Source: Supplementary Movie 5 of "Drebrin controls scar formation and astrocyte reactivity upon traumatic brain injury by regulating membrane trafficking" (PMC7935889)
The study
The authors compare astrocytes from normal mice and from mice lacking DBN, after stab wounds in the brain and after scratch wounds in culture, and ask what DBN does in the cells' response to injury, including the handling of internal membranes.

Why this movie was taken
To challenge the cells with extra membrane uptake. Cultured mouse cortical astrocytes express GFP-RAB8A, a fluorescent tag on a small GTPase that marks a set of membrane compartments. At 24 h after scratch injury they were starved for 2 h and then given EGF, which provokes macropinocytosis. Left panel: wild type (labelled DBN+/+). Right panel: DBN knockout (labelled DBN-/-). The display is inverted greyscale, so darker means more GFP-RAB8A. The images come from live confocal stacks. Recording began immediately after EGF was added and followed the cells for 10 min; there are about 16 frames. No clock or scale bar is visible in the frames supplied.

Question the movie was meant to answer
After EGF, where is GFP-RAB8A found in the cell, what forms does it take, and do these differ with and without DBN?

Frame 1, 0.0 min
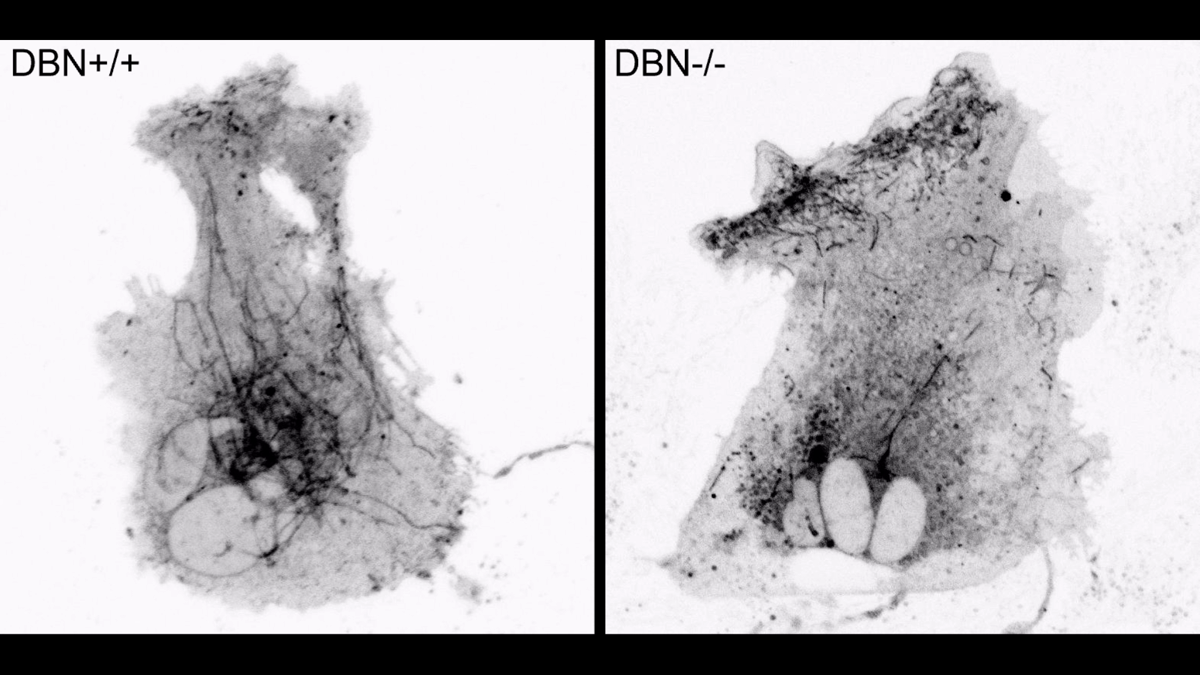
RAB8A acts on recycling membranes. In HeLa cells its active form sits largely on a tubular endocytic recycling compartment, its inactive form is cytosolic, and losing RAB8A slows return of the EGF receptor to the surface (PMC6442034). EGF should load this system: its receptor drives actin-rich ruffles that close into macropinosomes, and the cell must then sort and recycle the engulfed membrane. Drebrin binds the sides of actin filaments and reaches microtubule plus ends through EB3 (PMC5331215), so its loss could affect uptake, tubule formation or both.

The wild-type astrocyte has an extended tubular network. GFP-RAB8A is concentrated in a dense hub beside the nuclei, probably the pericentrosomal recycling compartment, and long, thin tubules run from it into the protrusion and toward the cell margins; the protrusion's tip holds mainly puncta and short tubules. The knockout astrocyte has only one prominent long tubule near its nuclei. Much of its RAB8A sits in scattered puncta and in short, tangled tubules packed along one edge, with a small branched patch toward the far flank and a few ring-like profiles, possibly vacuoles, deeper inside. So RAB8A still reaches membranes and can form tubules without DBN, but their length and position differ.

Since EGF has only just been added, these differences probably predate its effect, and one cell per genotype cannot show how typical they are.

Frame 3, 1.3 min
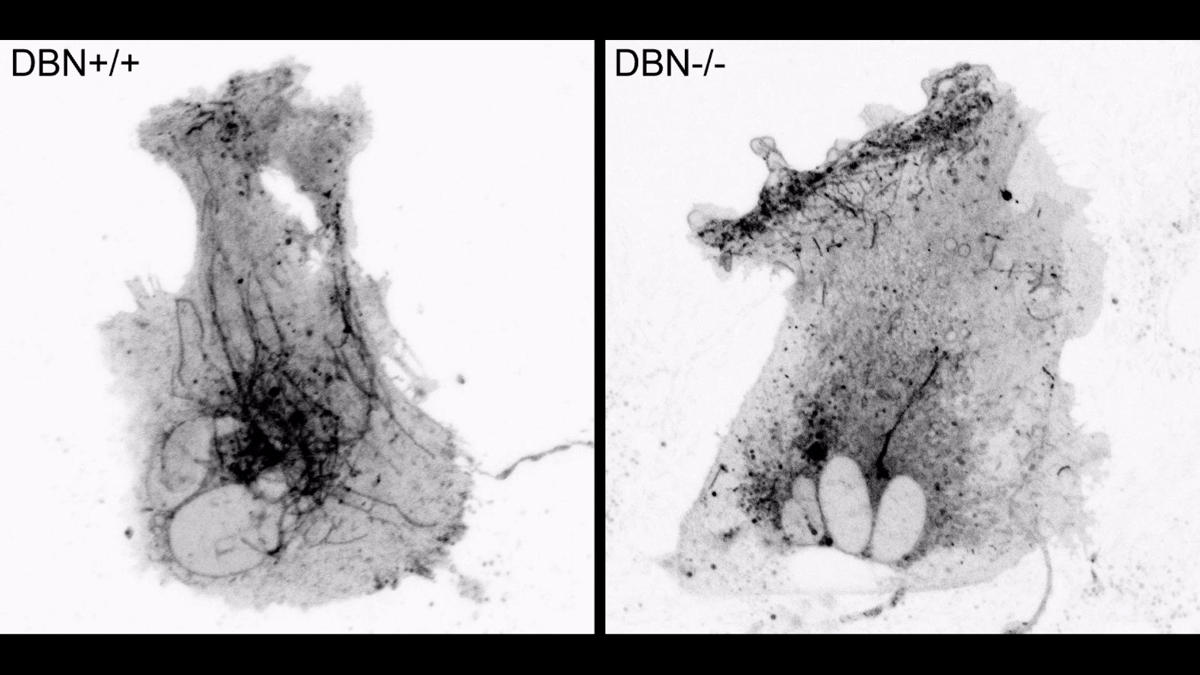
The wild-type astrocyte keeps its RAB8A hub while rapidly remodelling the tubules around it. Between successive frames, about 40 s apart, tubules beside the hub bend, shift and reconnect. A looped tubule on one flank and the long tubules into the protrusion persist, and fine branches become visible beside the nuclei. This probably reflects motors pulling membrane along microtubules, balanced by scission and retraction, though movement through the focal plane could mimic some of it.

The knockout astrocyte changes most at its RAB8A-rich edge. A broad fold there narrows and gives way to small rounded protrusions, while the tangle behind it looks more compact and punctate. EGF-driven ruffling could do this, but so could blebbing of a weakly supported cortex. Its single long perinuclear tubule and ring-like profiles persist, with no comparable network forming.

Neither cell shows a clear wave of large new macropinosomes, so the recycling membranes have probably received little extra load yet.

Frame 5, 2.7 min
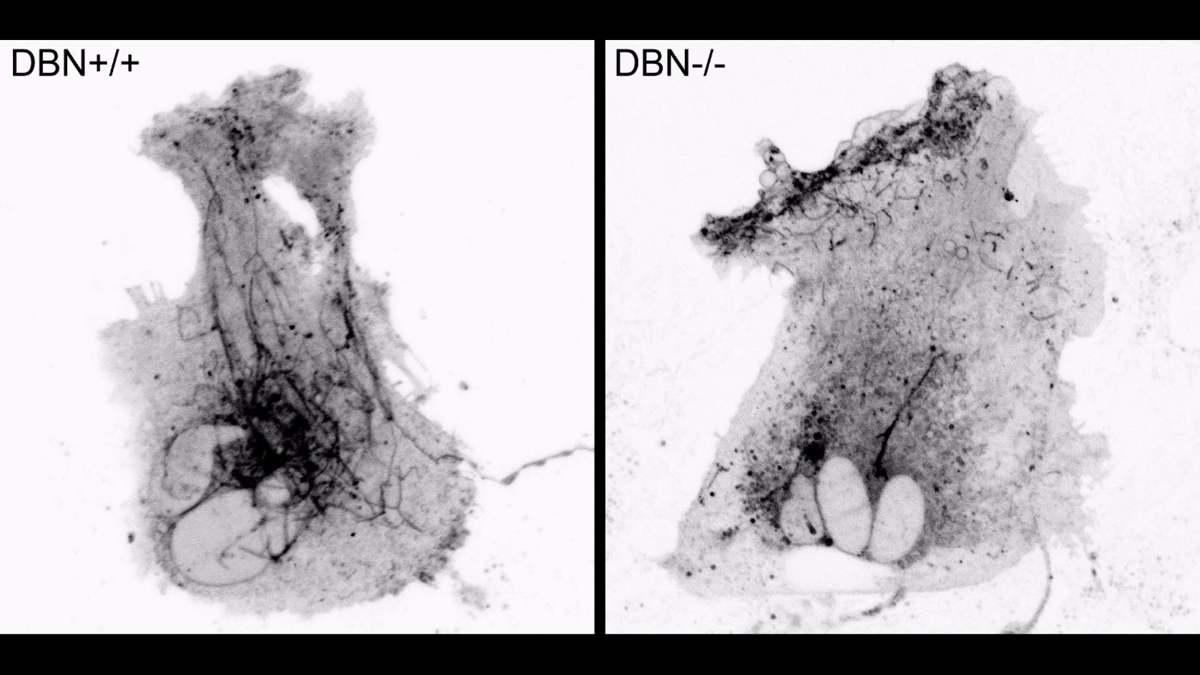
The wild-type astrocyte is rebuilding the outer part of its RAB8A network while the hub stays in place. On one flank, the looped tubule shortens within 40 s and by now is only a small, angular loop near a long tubule. On the opposite flank, two long, roughly parallel tubules give way to a branched, polygonal mesh near the cell margin. At the protrusion's tip, scattered puncta gather into a row along its axis, with a faint tubule leading from it toward the cell body, as if small carriers were collecting on a shared track. Membrane is thus extended and retracted in different places at once, probably by motors along microtubules. The apparent junctions could be fusions or simply overlaps.

The knockout astrocyte still remodels mainly at its RAB8A-rich edge. The lobe at one end collapses, while scalloped, pale-centred folds swell along the rest, with RAB8A outlining them. At the base of the spike, a round, thin-rimmed profile, slightly wider than either deeper ring, bulges from the margin where none was visible 40 s earlier. It could be a bleb or a forming macropinosome; closure is not resolved. The short tubules shift, but the perinuclear tubule and paired rings barely change. The knockout is therefore not inert: its surface is active, but no long-range network forms.

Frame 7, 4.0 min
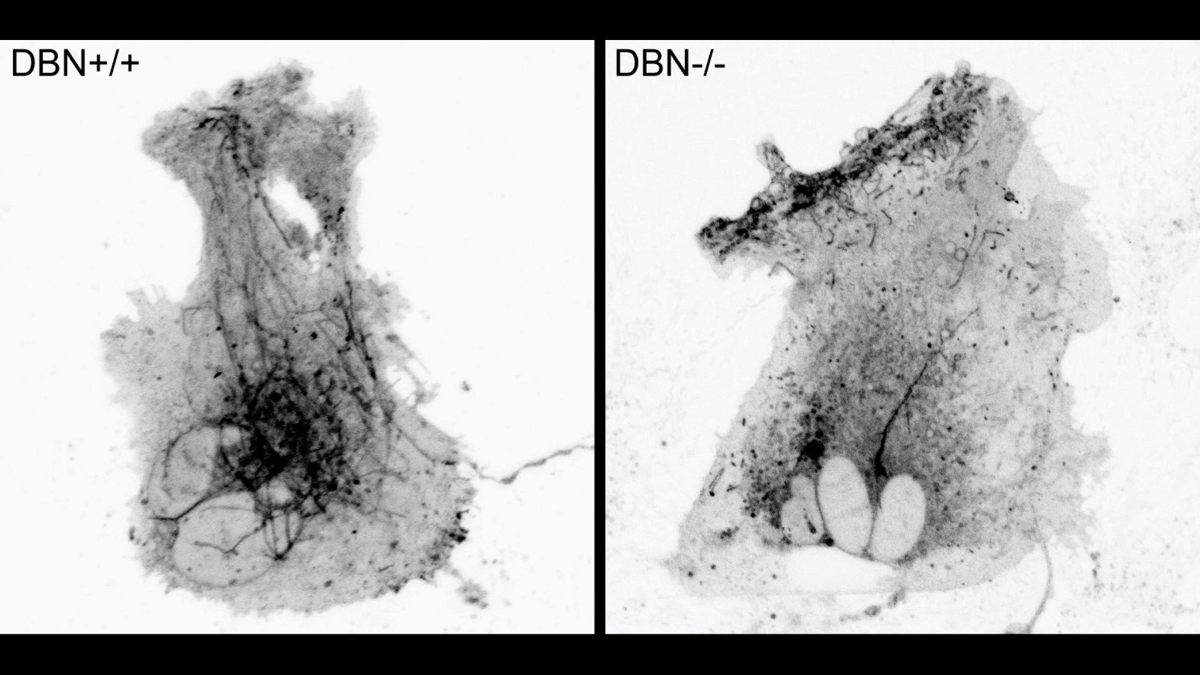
The wild-type astrocyte assembles RAB8A tubules at the tip of its protrusion. Puncta that had gathered in a row there are joined at 3.3 min by short tubules, and by 4.0 min several elongated, curved tubules occupy the same place, with puncta still strung along them. Small carriers fusing or being drawn out along microtubules would explain this, although individual fusions are not resolved. Meanwhile, the polygonal mesh near the cell margin breaks into fragments by 3.3 min and has largely faded by 4.0 min, and tubules lengthen over the nuclei. The hub keeps nearly the same density, so these changes do not visibly drain it.

The knockout astrocyte can also extend tubules: its perinuclear tubule thins and sends a faint extension farther from the nuclei between 3.3 and 4.0 min, and a separate, fine tubule appears beside the paired rings. Long-range extension is thus sparse without DBN, not absent. At the edge, pale-centred folds swell and then collapse within about 40 s. The round profile at the base of the spike acquires a sharper rim by 3.3 min and shifts into the cell by 4.0 min, while a smaller ring beside it becomes surrounded by RAB8A puncta. These behave like newly internalised vacuoles, perhaps macropinosomes, but no closure or fluid cargo is seen, so trapped folds or blebs remain possible.

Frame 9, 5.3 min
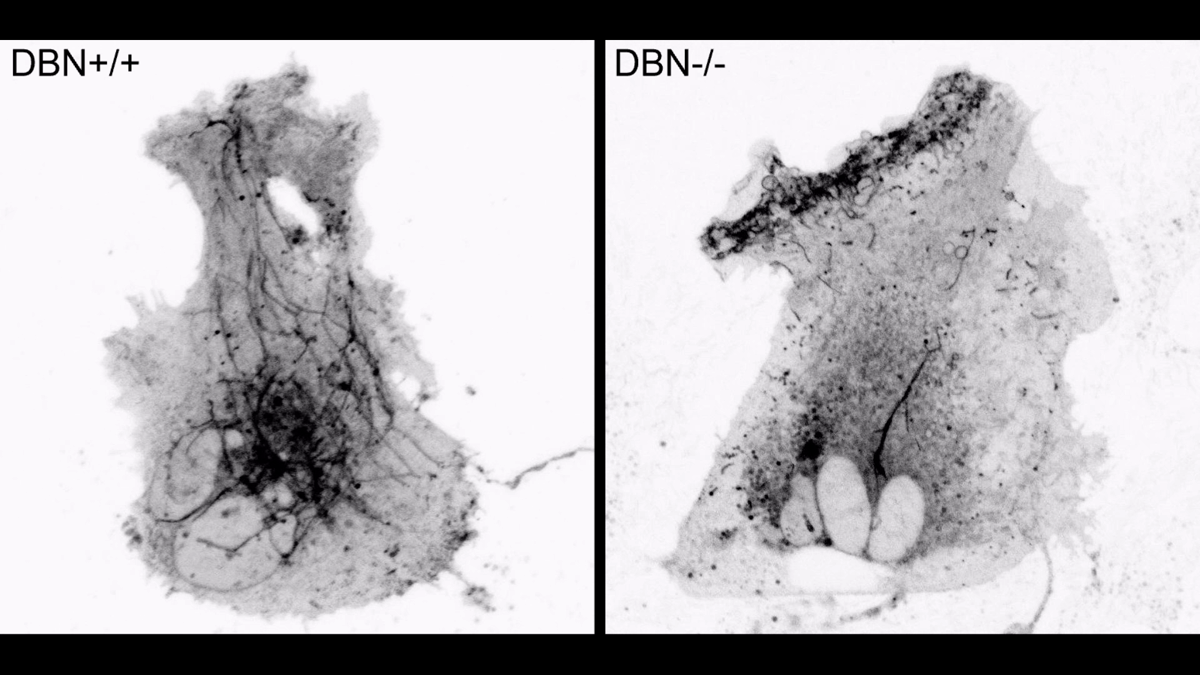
The wild-type astrocyte now spreads RAB8A tubules through its outer regions while the dense part of its hub begins to shrink. Mostly long, separate tubules between hub and protrusion at 4.0 min become a branched array with angular junctions by 5.3 min. Several fine tubules fan out toward the side margin, refilling the region left by the faded mesh. At the protrusion's tip, the beaded tubules become a smoother, arched pair. Membrane drawn from the hub into tubules could explain its decline, but the movie does not trace that transfer. Such redistribution could carry recycling membrane toward more of the surface.

The knockout astrocyte does not build on its earlier extension: its perinuclear tubule thickens and its far end draws back, leaving a small fork. A thin, pale veil spreads beside the spike. The round profile that shifted inward remains within the cell at 4.7 min; by 5.3 min a ring of similar size near the spike has a RAB8A-rich rim, though it may not be the same one. A larger, open, thin-walled vacuole-like profile also appears on the inner side of the dense band, wider than either deeper ring. It could be a macropinosome or a swollen recycling compartment; its origin is not resolved. The deeper paired rings persist, arguing against rapid processing of those compartments.

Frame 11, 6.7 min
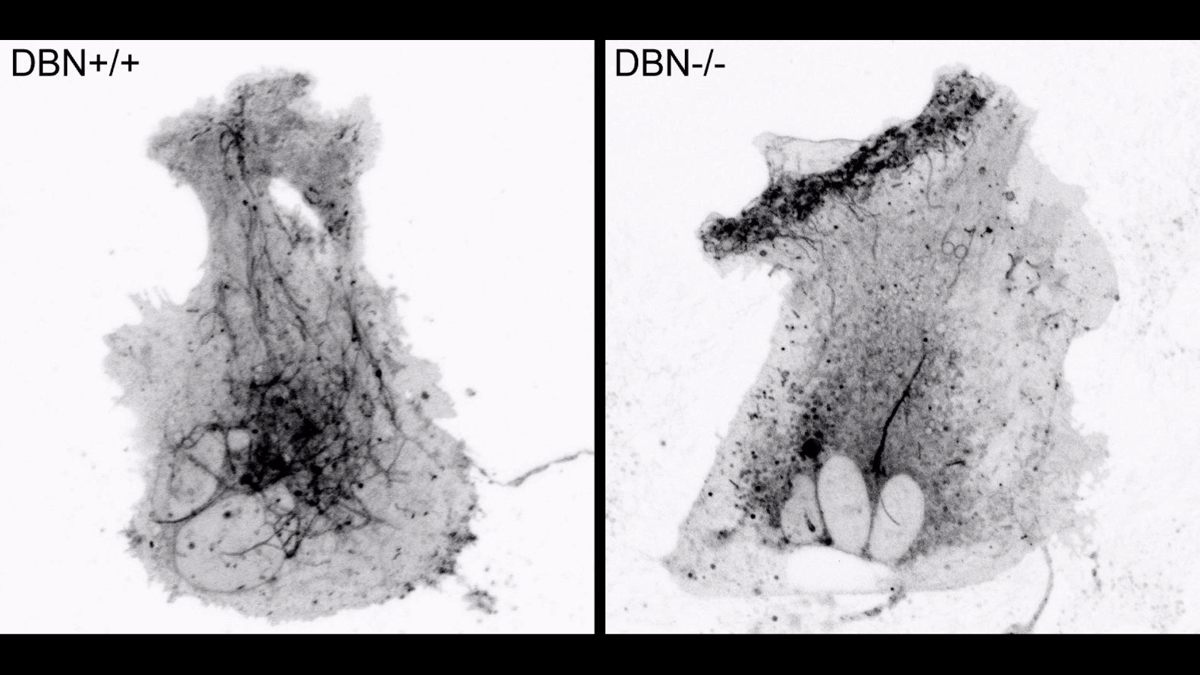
The wild-type astrocyte draws its RAB8A tubules back from the flank and builds a finer mesh close to the hub. The fan that reached the side margin at 5.3 min thins by 6.0 min and is largely reduced to short branches and fragments by 6.7 min, so that outward spread was transient. Meanwhile, a few long tubules and a loop beside the nuclei become a small-celled polygonal mesh, and new tubules arch over the neighbouring nucleus. The dense part of the hub continues to shrink, so the retreating flank tubules have not visibly refilled it. Scission, retraction and motor pulling probably act together, although focus could hide some outer tubules.

The knockout astrocyte's vacuole-like profile beside the band is short-lived: open at 5.3 min, it is filled with faint RAB8A signal at 6.0 min and only a blurred patch remains by 6.7 min. It probably collapsed or flattened, perhaps adding membrane to the band. At the edge, pale lobes swell at 6.0 min and then spread as a broad, flat veil by 6.7 min, which looks more like ruffling than blebbing. Behind it, the RAB8A band grows about a fifth wider and fine tubules extend a short way inward. A small branched cluster forms on the far flank. The perinuclear tubule loses its fork, and the paired rings persist, so the knockout still forms tubules locally without connecting them into a cell-wide network.

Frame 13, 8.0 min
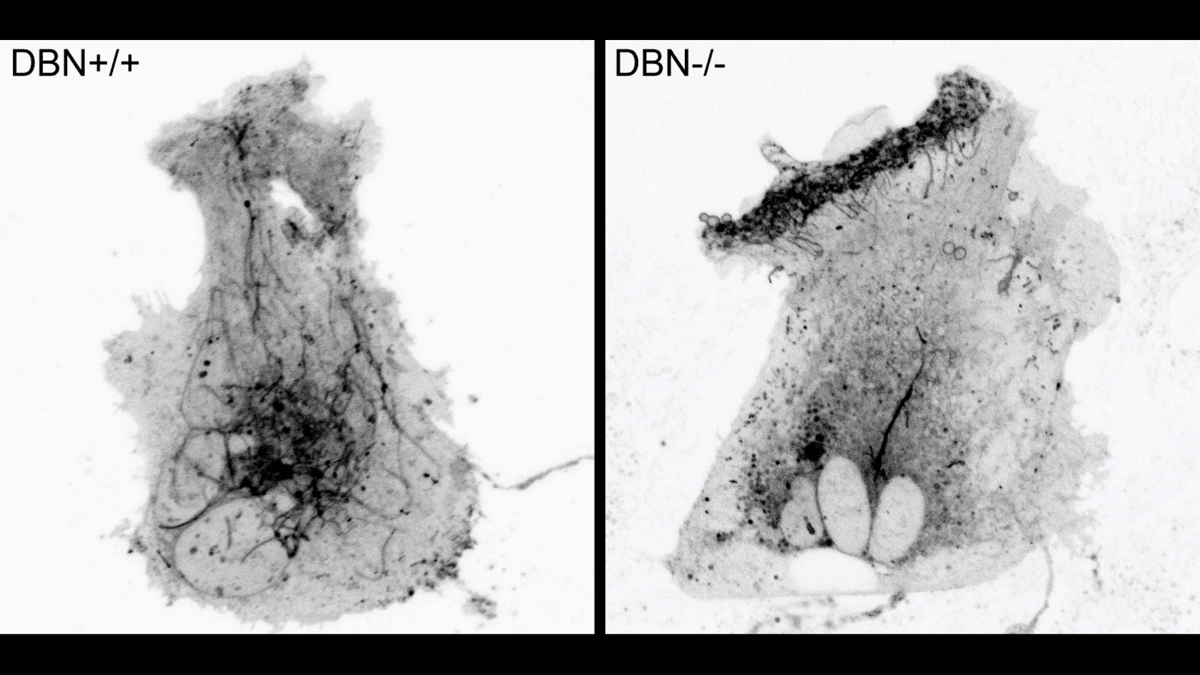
The wild-type astrocyte keeps its RAB8A hub and sends tubules outward again, this time as a few long, curved ones. A fine tubule rises from the arch over the nucleus along one flank by 8.0 min. On the other flank, long tubules curve toward the margin where the earlier fan had been lost, so that region can be supplied repeatedly. Meanwhile, several tubules at the base of the protrusion thin or fragment, and the small perinuclear mesh tightens. Motor pulling and scission probably continue together, although focus may hide some tubules.

The knockout astrocyte's veil narrows and folds into a looped finger, consistent with a collapsing ruffle, while a rounded, pale lobe swells farther along the edge and a few small rings bud at one end. The RAB8A band becomes denser and slightly wider, and tubules project inward from it like a comb, so membrane there can tubulate but still does not connect with the perinuclear region. The far-flank cluster enlarges into a broad, flattened swelling with a fine tubule extending from it. The perinuclear tubule regains a fine, bent tip. Of the paired rings, the initially fainter one has a clearly stronger RAB8A rim and is slightly smaller than at 5.3 min, as if this compartment had begun recruiting RAB8A.

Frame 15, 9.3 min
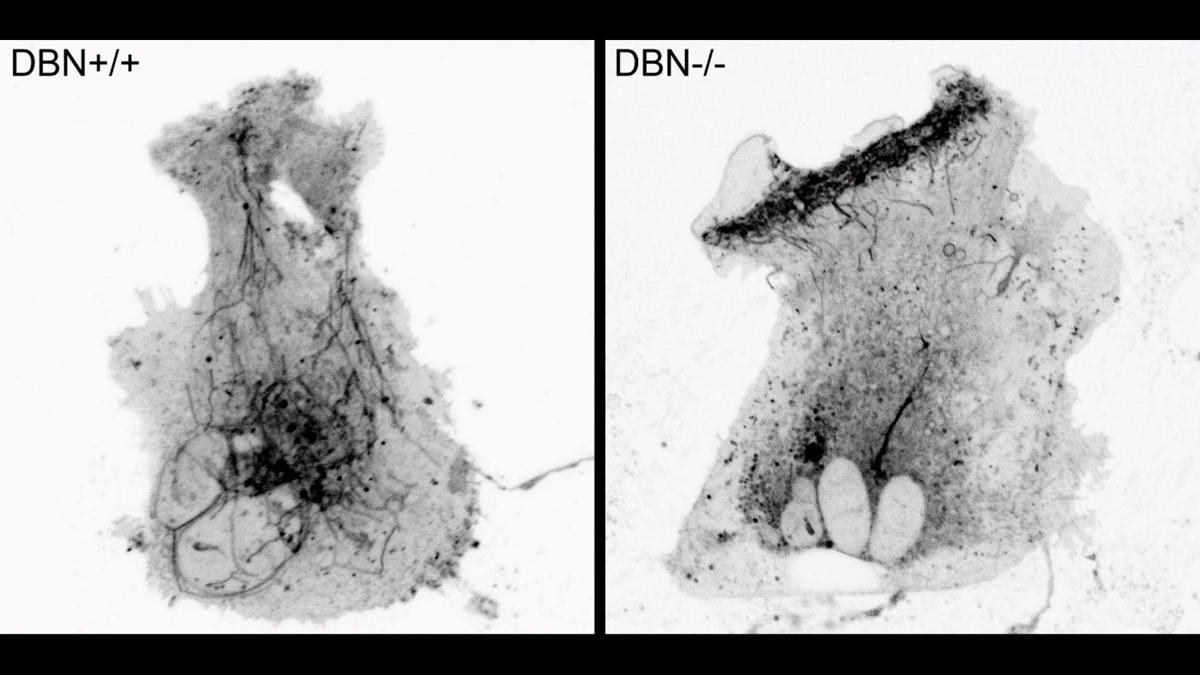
The wild-type astrocyte is steering RAB8A tubules around its nuclei while refilling the base of its protrusion. The arch between the two nuclei lengthens by 8.7 min and follows much of the second nucleus by 9.3 min, probably along microtubules that skirt the envelope. A faint, even rim around this nucleus was present from the start, but the new outline is much stronger, kinked and branched, and grows from existing tubules, which makes RAB8A recruitment to the envelope itself less likely. At the protrusion's base, where tubules had thinned, several now splay from a common stem. Most long flank curves give way to short, angular branches beside the hub.

The knockout astrocyte's looped finger shortens as a veil spreads beside it by 8.7 min, swelling into a large, pale, thin-rimmed lobe by 9.3 min: a ruffle or bleb, not yet an internalised macropinosome. Behind the band, which is near its darkest, inward tubules lengthen and branch, and the far-flank swelling sends a fine tubule toward the paired rings. The two rings now part ways: one keeps gaining RAB8A and contracts further, while its neighbour fades after 8.7 min. Neighbouring vacuoles can therefore differ in RAB8A recruitment, although focus may add to the contrast. Tubulation continues without DBN, but still in separate patches.

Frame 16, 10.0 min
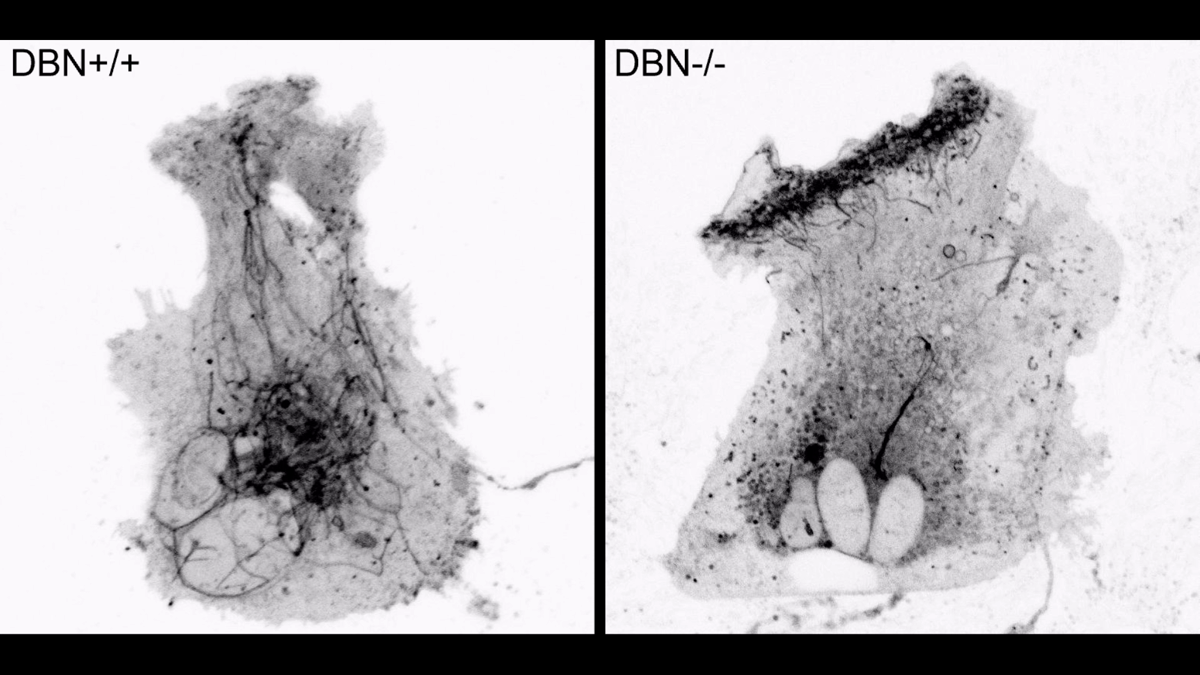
The wild-type astrocyte straightens the tubules between its protrusion and hub. Strands already ran most of this way at 8.7 and 9.3 min; by 10.0 min one that had bent toward the flank is gone, and several long, nearly parallel strands descend from the stem almost to the hub, probably along aligned microtubules. The direction of growth is unresolved. The small branches below the hub give way to longer tubules toward the margin, and the outlines around the nuclei persist with new branches across one nucleus.

The knockout astrocyte's large pale lobe shrinks within 40 s to an angular flap and spike. No large vacuole is visible inside, which favours a retracting ruffle or bleb, but the flap is still open and its outcome lies beyond the recording. The band and inward comb persist, and the far-flank tubule lengthens past the paired rings. One ring now has a rim about four times stronger than at 5.3 min and a diameter about 15% smaller, while its neighbour remains faint; shrinkage alone would concentrate RAB8A far less, so recruitment is likely. The perinuclear tubule stays isolated.

Over 10 min, then, the wild-type cell repeatedly rebuilds a network around a hub that loses density, while the knockout accumulates RAB8A in a band and tubulates in patches. Without a pre-EGF baseline or more cells, neither EGF dependence nor generality can be judged here.

